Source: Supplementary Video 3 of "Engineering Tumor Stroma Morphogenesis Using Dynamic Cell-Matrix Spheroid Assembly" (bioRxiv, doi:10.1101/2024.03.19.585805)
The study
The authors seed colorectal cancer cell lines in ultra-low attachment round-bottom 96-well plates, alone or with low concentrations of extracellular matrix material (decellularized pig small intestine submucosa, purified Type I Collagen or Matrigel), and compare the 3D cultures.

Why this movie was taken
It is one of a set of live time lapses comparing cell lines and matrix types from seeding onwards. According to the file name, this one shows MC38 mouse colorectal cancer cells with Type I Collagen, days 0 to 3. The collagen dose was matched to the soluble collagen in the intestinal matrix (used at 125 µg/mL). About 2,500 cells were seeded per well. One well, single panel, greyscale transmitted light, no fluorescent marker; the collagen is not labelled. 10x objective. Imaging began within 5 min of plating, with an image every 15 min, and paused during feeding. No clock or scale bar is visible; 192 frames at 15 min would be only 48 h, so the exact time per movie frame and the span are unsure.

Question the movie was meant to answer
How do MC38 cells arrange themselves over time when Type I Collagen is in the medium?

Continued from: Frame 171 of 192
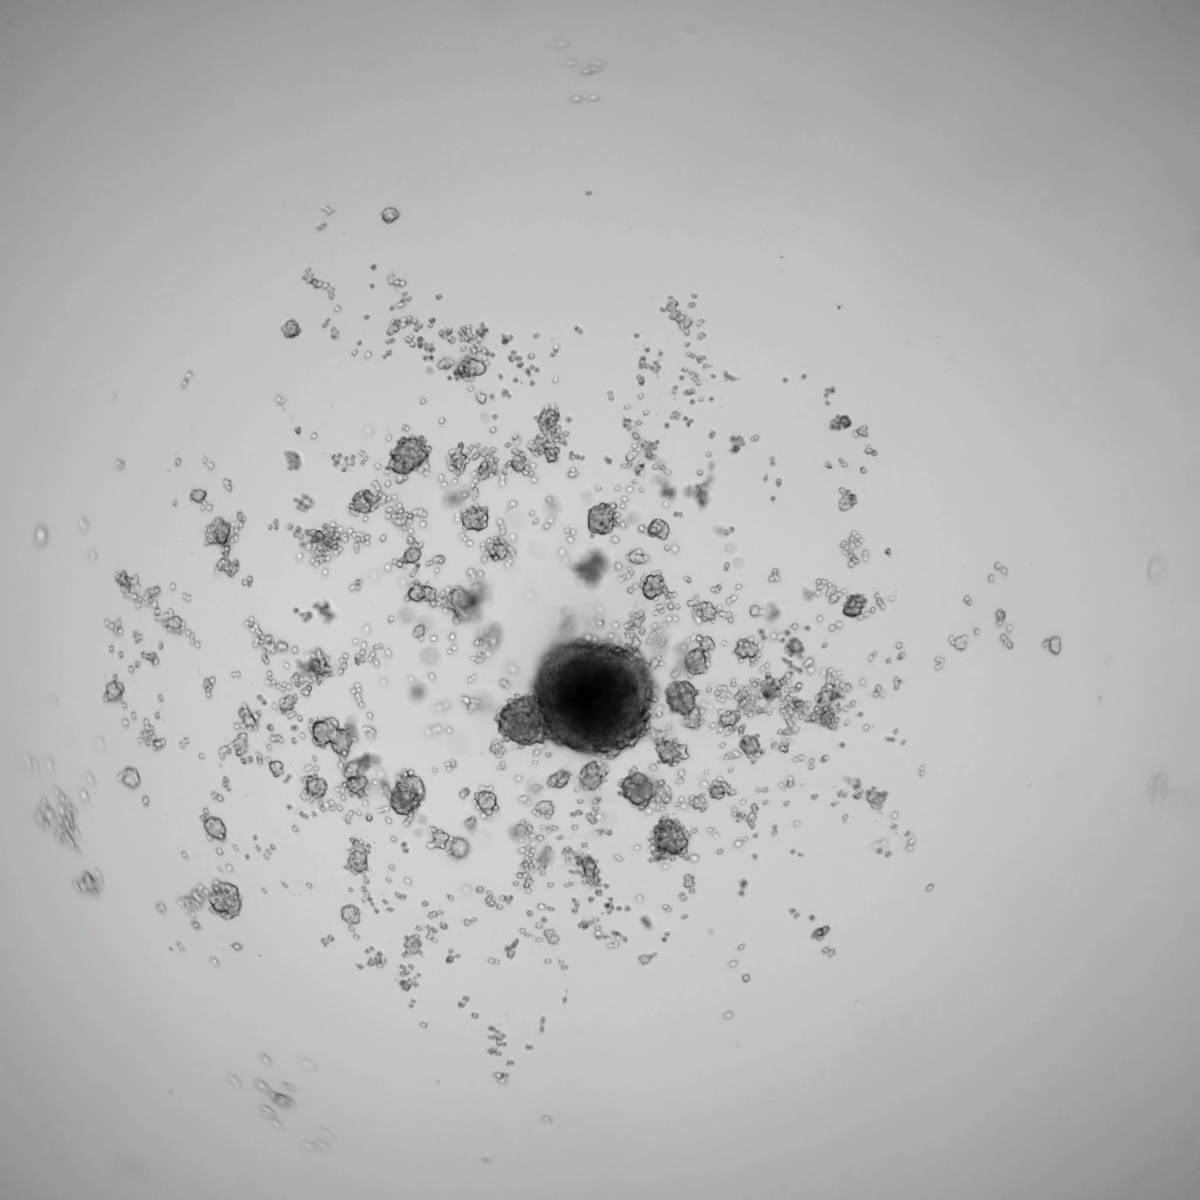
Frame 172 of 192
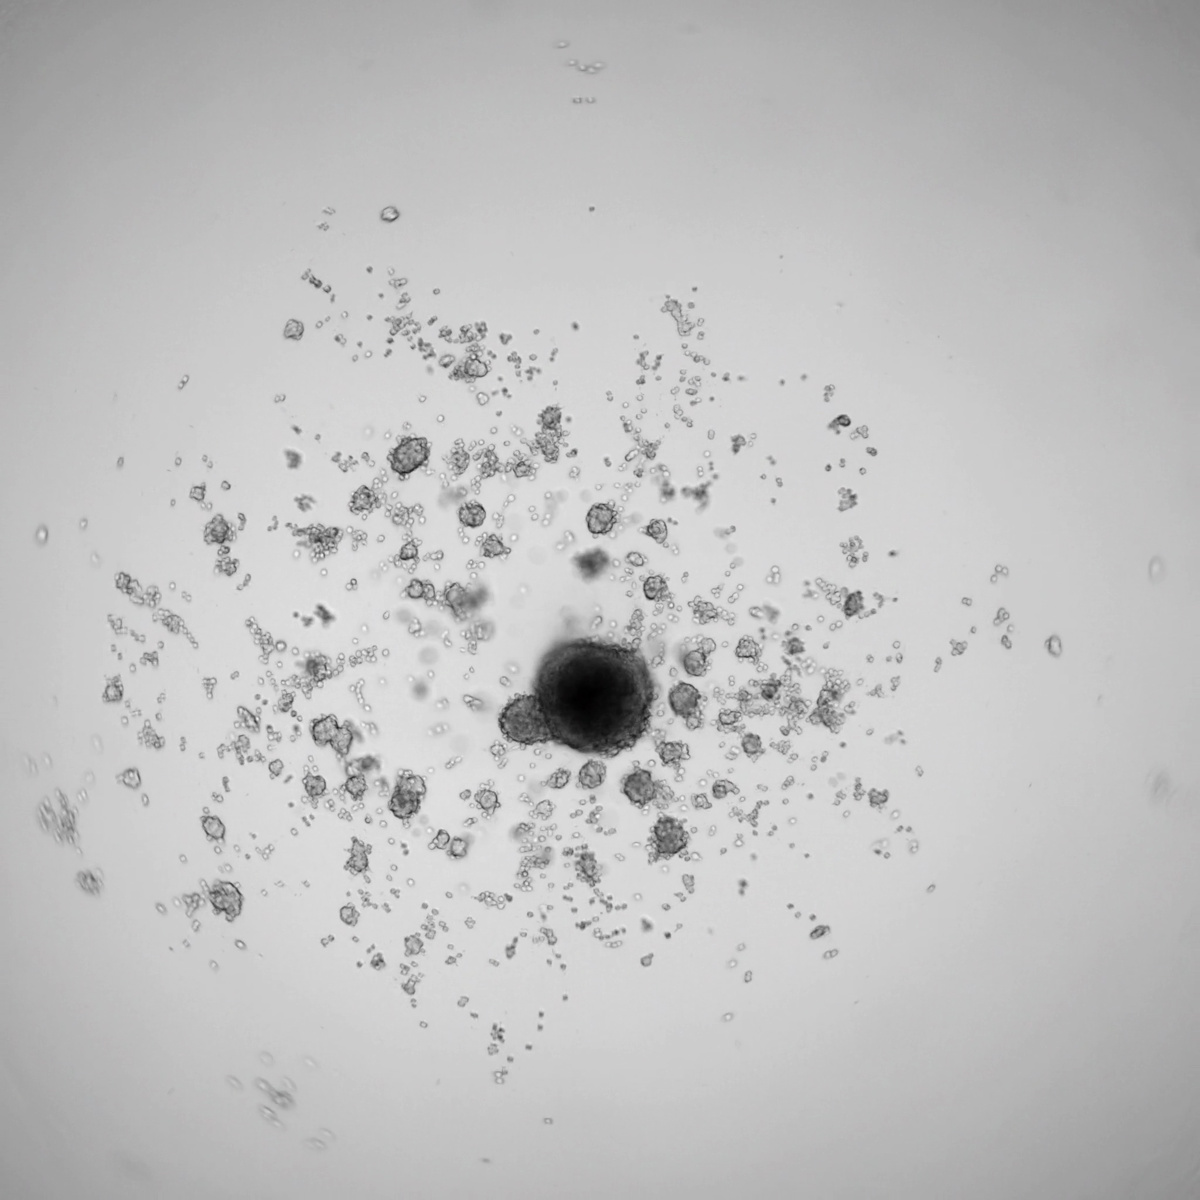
The MC38 spheroid and its attached satellite do not visibly change in this step. The satellite keeps its broad border and both clefts, so fusion, which has been running over hours, has not measurably advanced in one frame interval.

The fringe shows the same restlessness as in the preceding frames: groups turn, change outline or shift by about a cell diameter, and single cells take new positions. Some discs above the spheroid look rounder, and a lobed one there becomes a cleaner oval. Rotation showing another side explains such quick changes of outline more simply than sudden compaction. The blurred clumps remain separate from the spheroid's upper edge. The contrast is between cells locked by many neighbours and cells held by few, which can keep turning without leaving their place in the wider pattern.

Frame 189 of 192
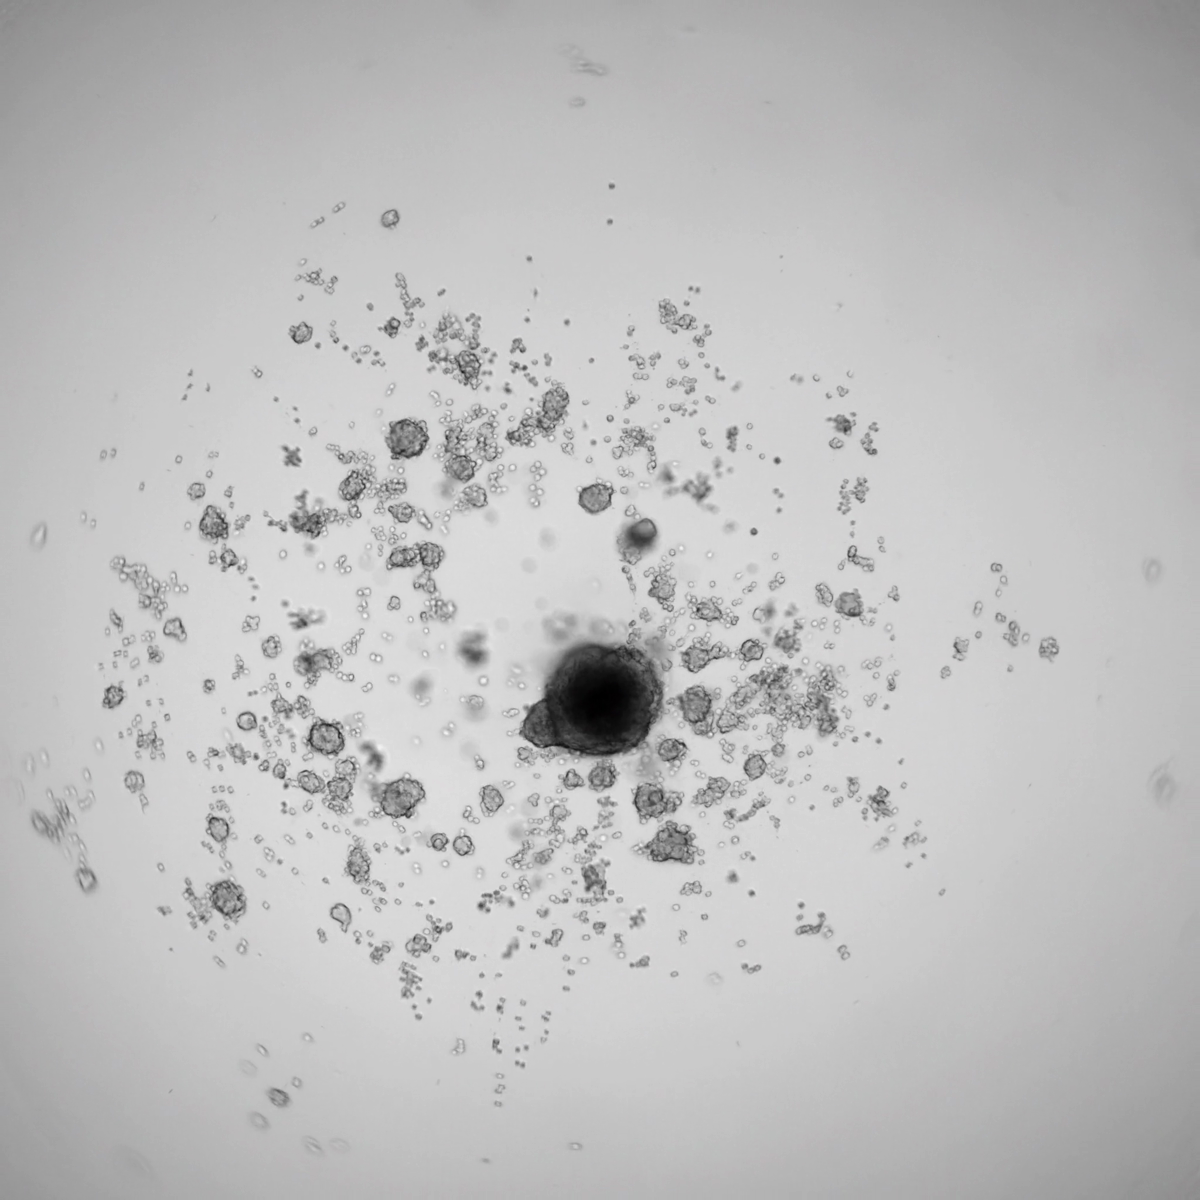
The MC38 spheroid is now clearly fusing with its largest satellite, which supports the adhesion I inferred earlier over mere overlap in depth. Over nominally four hours, the satellite changed from a sphere between two clefts into a darker, shorter cone. Its lower cleft has largely filled, while an upper notch remains. Adhesion and cortical tension are probably spreading its cells into the larger tissue, although part could also have slipped behind the spheroid.

Below left, a two-lobed aggregate rounded into a single body by the same process. Several aggregates above the spheroid drifted farther outward, widening the cell-free zone there. One blurred clump moved toward the spheroid and then away, while another moved outward until it overlapped a small aggregate. Such reversals fit weak fluid drift above the focal plane better than steady collagen traction, and the new overlap does not prove attachment. To the spheroid's right, loose cells have gathered more densely without compacting, so aggregation remains local and incomplete.

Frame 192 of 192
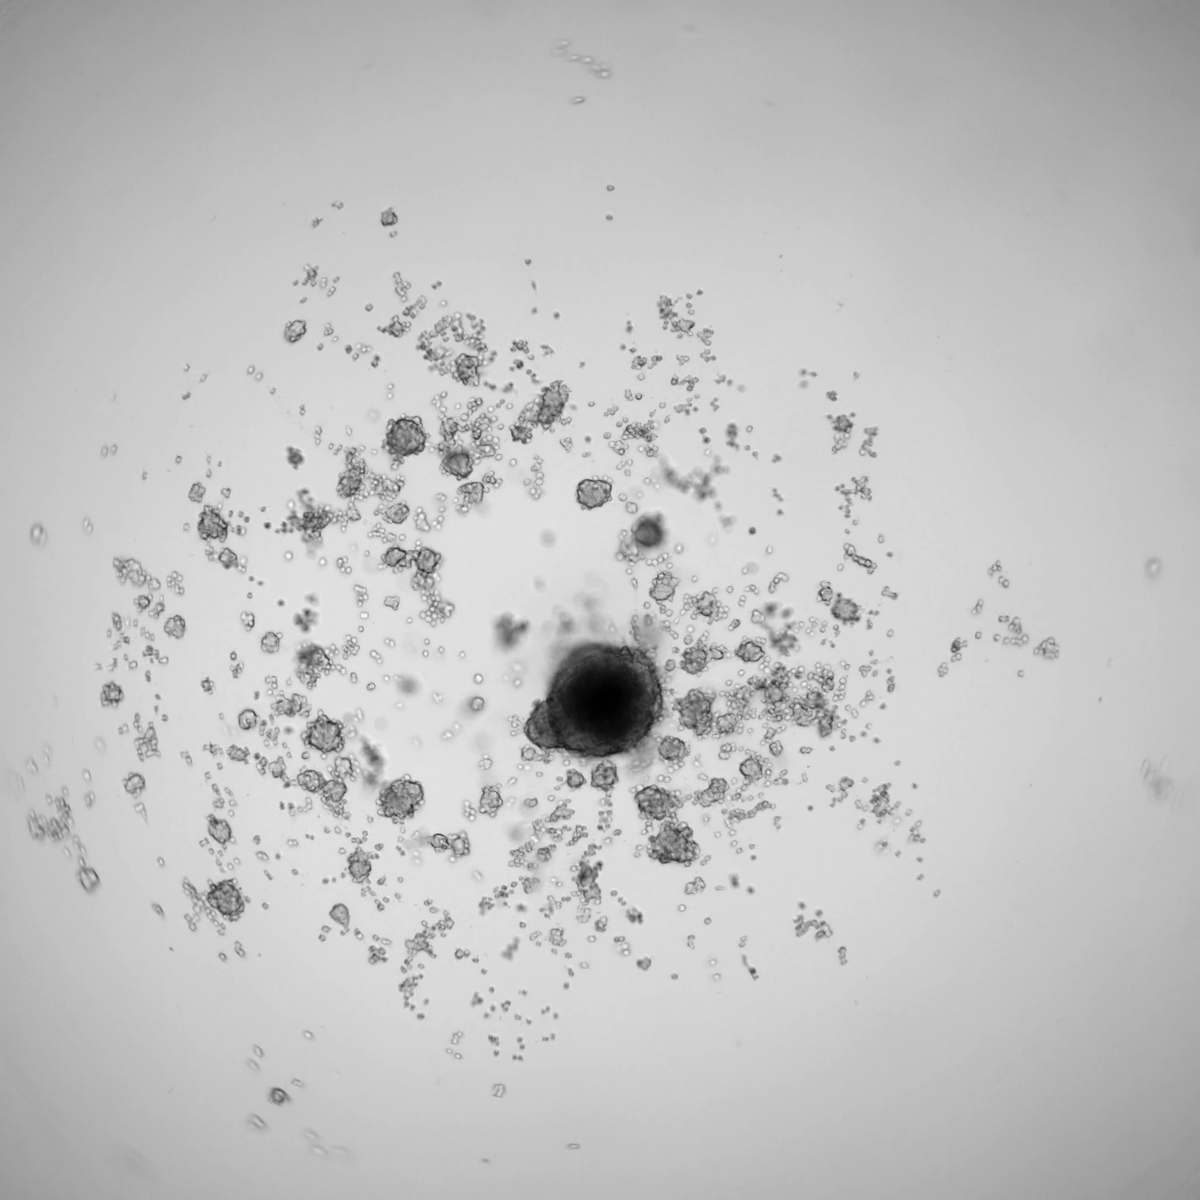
The MC38 spheroid keeps its satellite as a cone with its upper notch still visible, so fusion held but did not clearly advance in nominally 45 minutes. The one abrupt movement is local: the blurred clump left of the spheroid jumped about four cell diameters toward it between two frames, while its neighbours kept moving at their usual rate. That suggests a loose body above the focal plane slipping or drifting, not a disturbance of the whole well. The blurred body above right turned but still overlaps its small aggregate, so attachment and overlap in depth remain unresolved. Below left, two small discs drew into contact.

The movie therefore ends with one dominant spheroid built by successive fusions, among many compact aggregates and uncollected cells. Adhesion and cortical tension explain most of the fusion. The fringe is what sets this well apart: in the study's matrix-free MC38 well, nearly all cells joined one body early and almost none remain outside it. Collagen therefore probably keeps cells from being collected, though one well of each and an unlabelled matrix cannot show how.

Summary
MC38 cells on a non-adhesive curved floor first gather passively, then build tissue by adhesion and, probably, actomyosin tension. Times are nominal at 15 min per frame and omit pauses. Within about 15 min, falling and rolling brought scattered round cells into a loose sheet. By about 2 h it had torn into chains and islands, which thickened into compacting aggregates by about 5 h. Touching aggregates then flowed together into a C-shaped mass (13 h), whose cleft shut by about 17 h. From about 21 to 27 h this mass absorbed its right shoulder, rounded, shrank in outline by about a sixth and darkened, consistent with denser, deeper packing. Smaller neighbours docked and merged later, and one large satellite was still fusing at the end, about 48 h. Around the spheroid, many small groups compacted independently, many cells stayed uncollected, and the fringe grew. Its loose groups turned and shifted in every frame, while the spheroid's shape changed only over hours, as expected of broad, established contacts.

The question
Largely answered for arrangement. With Type I Collagen in the medium, MC38 cells formed one dominant, compact spheroid by stepwise fusion, surrounded by many small aggregates and loose cells, rather than collecting into a single body. Frames 2, 9 and 22 show gathering, tearing and coarsening; 43 to 69 show fusion; 84 and 108 show rounding; 151 to 192 show docking, partial satellite fusion and the persistent fringe. The study's other wells show what is specific. MC38 cells alone gather into the same kind of sheet, but nearly all are in one connected mass by frame 22 and one compact body by about frame 43, with almost no fringe afterwards. Matrigel also gives one body, with only a few small satellites, while intestinal matrix leaves separate outer aggregates. CT26 cells show the same contrast between collagen and cells alone. So collagen probably slows and limits collection, perhaps by holding cells or blocking their slide inward. The collagen is unlabelled and there is one well per condition, so neither the mechanism nor the reproducibility is shown.

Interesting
First, the fringe covers about 2.6 times more area at frame 192 than at frame 53, although the spheroid absorbed neighbours. Isolated cells became pairs that later parted (frames 92 to 110), so division probably drives much of this, with spreading into a thinner layer possible too. I am confident of the trend and fairly confident of the cause. Nuclear-label tracking and EdU would test it.

Second, the lower-left satellite stayed close to the spheroid for many hours before fusing (frames 108 to 189). Contact, or maturation of its surface, may limit fusion. I am confident of the delay. Labelled E-cadherin and collagen, with pairs brought together by micromanipulation, could separate these.

Third, aggregates above the spheroid drifted outward by two to four cell diameters per interval, while most of the fringe stayed in place and the spheroid itself moved the other way, together leaving a sparse zone (frames 151 to 192). Weak fluid drift, collagen remodelling or active movement could each contribute; my confidence in any one is low. Tracer beads, labelled collagen and a myosin inhibitor would help.

